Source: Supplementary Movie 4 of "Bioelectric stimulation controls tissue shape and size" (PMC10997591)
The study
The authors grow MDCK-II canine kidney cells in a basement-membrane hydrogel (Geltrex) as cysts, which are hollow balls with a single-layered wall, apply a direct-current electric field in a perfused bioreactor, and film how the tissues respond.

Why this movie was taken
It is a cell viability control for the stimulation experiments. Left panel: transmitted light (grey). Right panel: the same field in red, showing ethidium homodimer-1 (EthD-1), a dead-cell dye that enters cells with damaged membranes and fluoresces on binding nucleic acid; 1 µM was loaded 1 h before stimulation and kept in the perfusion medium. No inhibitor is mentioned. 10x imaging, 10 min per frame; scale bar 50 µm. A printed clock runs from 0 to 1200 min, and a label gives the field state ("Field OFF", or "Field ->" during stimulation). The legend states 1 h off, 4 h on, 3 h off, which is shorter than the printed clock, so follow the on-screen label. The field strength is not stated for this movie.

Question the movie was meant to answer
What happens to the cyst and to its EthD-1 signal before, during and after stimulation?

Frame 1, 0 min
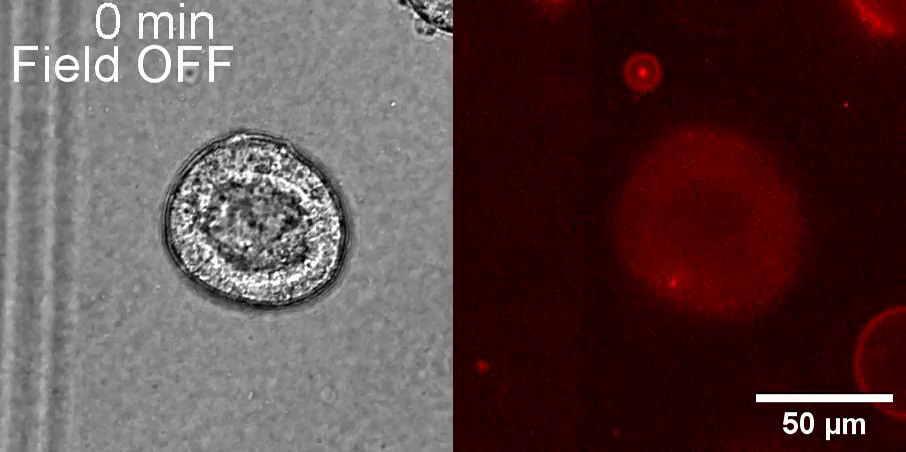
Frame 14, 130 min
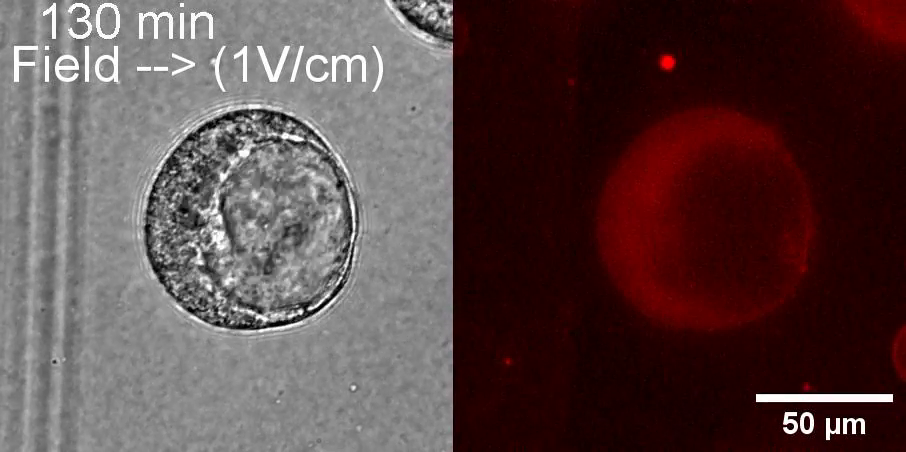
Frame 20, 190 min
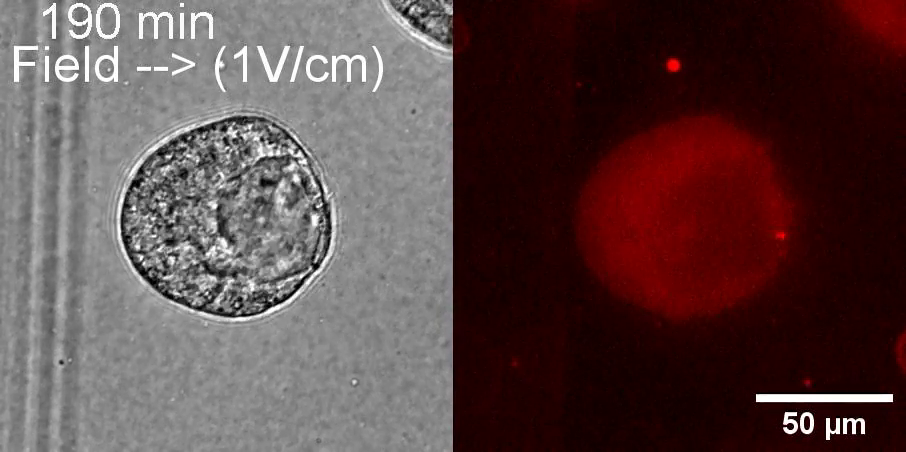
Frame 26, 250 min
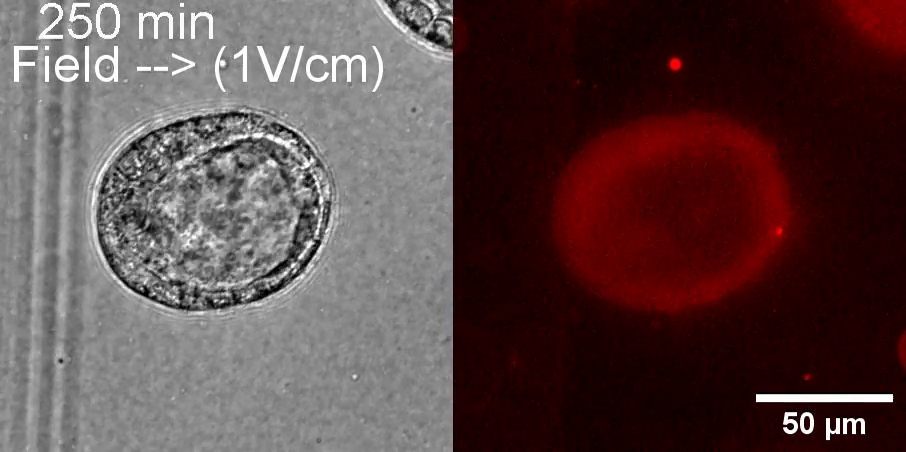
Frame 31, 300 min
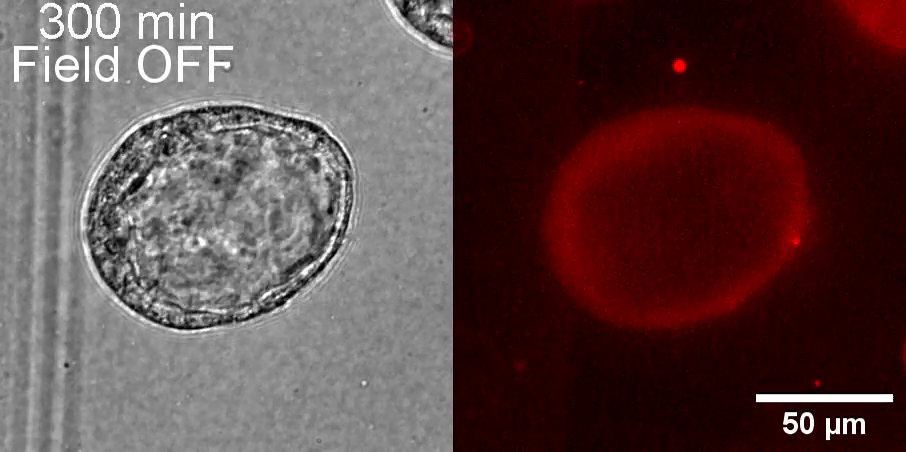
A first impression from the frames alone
Inflation stops and partly reverses under a continuous field, then resumes. Seen: the lumen is large at 130 min, small and eccentric at 190-200 min, and large again by 240 min, while the label shows the field on throughout. No complete collapse is seen. Inference: transient junctional leakage, actomyosin contraction, a two-phase ion-transport response, or the cell mass invading the lumen region faster than fluid enters. A slow inflate-release cycle under constant drive would be a mechanical property worth knowing.

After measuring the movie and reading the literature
Kidney cyst shrinks and re-inflates under field
With the electric field labelled as on throughout, one hollow ball of kidney cells swelled for about an hour, shrank for 30 minutes and then swelled past its first peak; a small leak that sealed is the likeliest cause but was not seen.

What cannot be tested comes first: no luminal tracer, 3D volume, inhibitor or current log accompanies this movie, and no opening in the wall is resolved in any of the six movies examined. The cause is therefore inferred from one cyst.

What is seen is firm. With the field labelled on, the cyst swells to 1.34 times its resting area by 130 min, falls to 1.10 by 160 min, rebounds to about 1.25, hesitates, and from about 230 min swells to 1.72. A second outline, from the red channel, falls 19% over the same 30 min. The hand-traced lumen falls 54% in area. Background sharpness is steady. Because the outer outline shrinks too, cells crowding into the lumen cannot explain this step; loss of fluid is the simplest account. That does not hold for the whole interval: from 170 to 220 min the outline is largely restored while the lumen still looks about half its peak, so wall thickening or tilt must contribute.

The likeliest cause is a small leak that sealed. The right wall is very thin before the fall, then flattened and wrinkled, and thicker later. Dye-positive specks lie in that wall, but before the fall as well. The net loss, about 2.3 pL/min by a rough sphere estimate, is close to the 2 pL/min inflow the authors quote, so this would be a slow leak. Movie 5, the authors' rupture example, falls further and refills only partly. The full pattern appears in 0 of 5 other movies; Movies 1 and 3 show only slight late shrinkage, Movie 2 none by eye.

The source paper covers part of this. It reports bursting and self-repair at the highest field, usually without further inflation, and calls this movie steady inflation, which the pixels contradict. Supplementary Fig. 5 plots single cysts at medium current with the same hump and dip, roughly 8 of about 17 overlapping traces in one panel by eye, without comment; the mean in Fig. 1c hides it. Their loose clustering around the third hour leaves room for a two-phase cell response or an unsteady current. Movies 3 and 5 rising through that window speak against both, although runs cannot be matched.

So the observation is sound and the first reader's list contains the likely cause, but 'inflate-release cycle' goes too far: one main dip, one small one. It is a milder case of known rupture and repair, unusual for resuming to a larger size. A luminal tracer every 1-2 min with a logged current would decide it.

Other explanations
(a) Two-phase ion-transport or junction response to the field, about 0.17. For: humps cluster loosely at 2-2.8 h and dips at about 2.8-3.8 h in Supp. Fig. 5. Against: Movie 3 rises through that window and Movie 5 widens to 190 min. Untested.
(b) Fluctuating current or perfusion, about 0.13. For: the same loose timing, no log. Against: Movie 5 under the same label, though the same run is not proved.
(c) Cells thickening into the lumen, as in Movie 8: about 0.12 as main cause, and a likely contributor at 170-220 min. Against: it cannot explain the 19% fall of the outline.
(d) Active actomyosin contraction, about 0.05. The thin side looks slack rather than tight; untested.
(e) Tilt, rotation or focal drift, about 0.05 as main cause. Two contours and steady background speak against it for 130-160 min; it may exaggerate the lumen change.

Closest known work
Nearest, opened: PMC10997591 (source). Same cysts, field, rupture and self-repair, and uncommented single-cyst humps and dips. Left as new: pointing out that a cyst described as steady shrinks and then exceeds its first peak while the field label stays on.
PMC12238380, opened by keyword only: MDCK lumens respond to injected volume and osmotic shock, epiblast collapses; my keywords returned no shrink-and-refill cycle.
Abstracts only: PMC8460836 (lumen shape in MDCK spheroids), PMC5542556 (claudin-5a seals Kupffer's vesicle).
From memory, untested leads: inflate-leak-reseal cycles in Hydra, blastocysts and hydraulic-oscillation theory; searches 34, 37 and 38 did not return them, so absence from print is not shown.

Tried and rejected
A first texture mask caught halo and stripes and was replaced. Green-threshold areas in Movies 1, 2 and 8 were unstable and are not used. Bead tracking failed because cyst signal entered the search box. Movie 5's partial outline also reads 73,088 px at 130 min and 69,044 at 140; the mask touches the image text and neighbour, and its width keeps growing, so I do not count this as a dip.
Red signal: luminal red above background rises from 20 to 59 between 130 and 190 min, and summed red over the cyst mask rises about 32% from 130 to 150 min. Dye entry, thicker tissue and widefield blur all fit, so it supports no reading.
Repeated cycling is rejected: one main dip and one small one. 'Tail-side' is unverified: the thick wall is on the left with the arrow to the right, opposite to Movies 2 and 8.

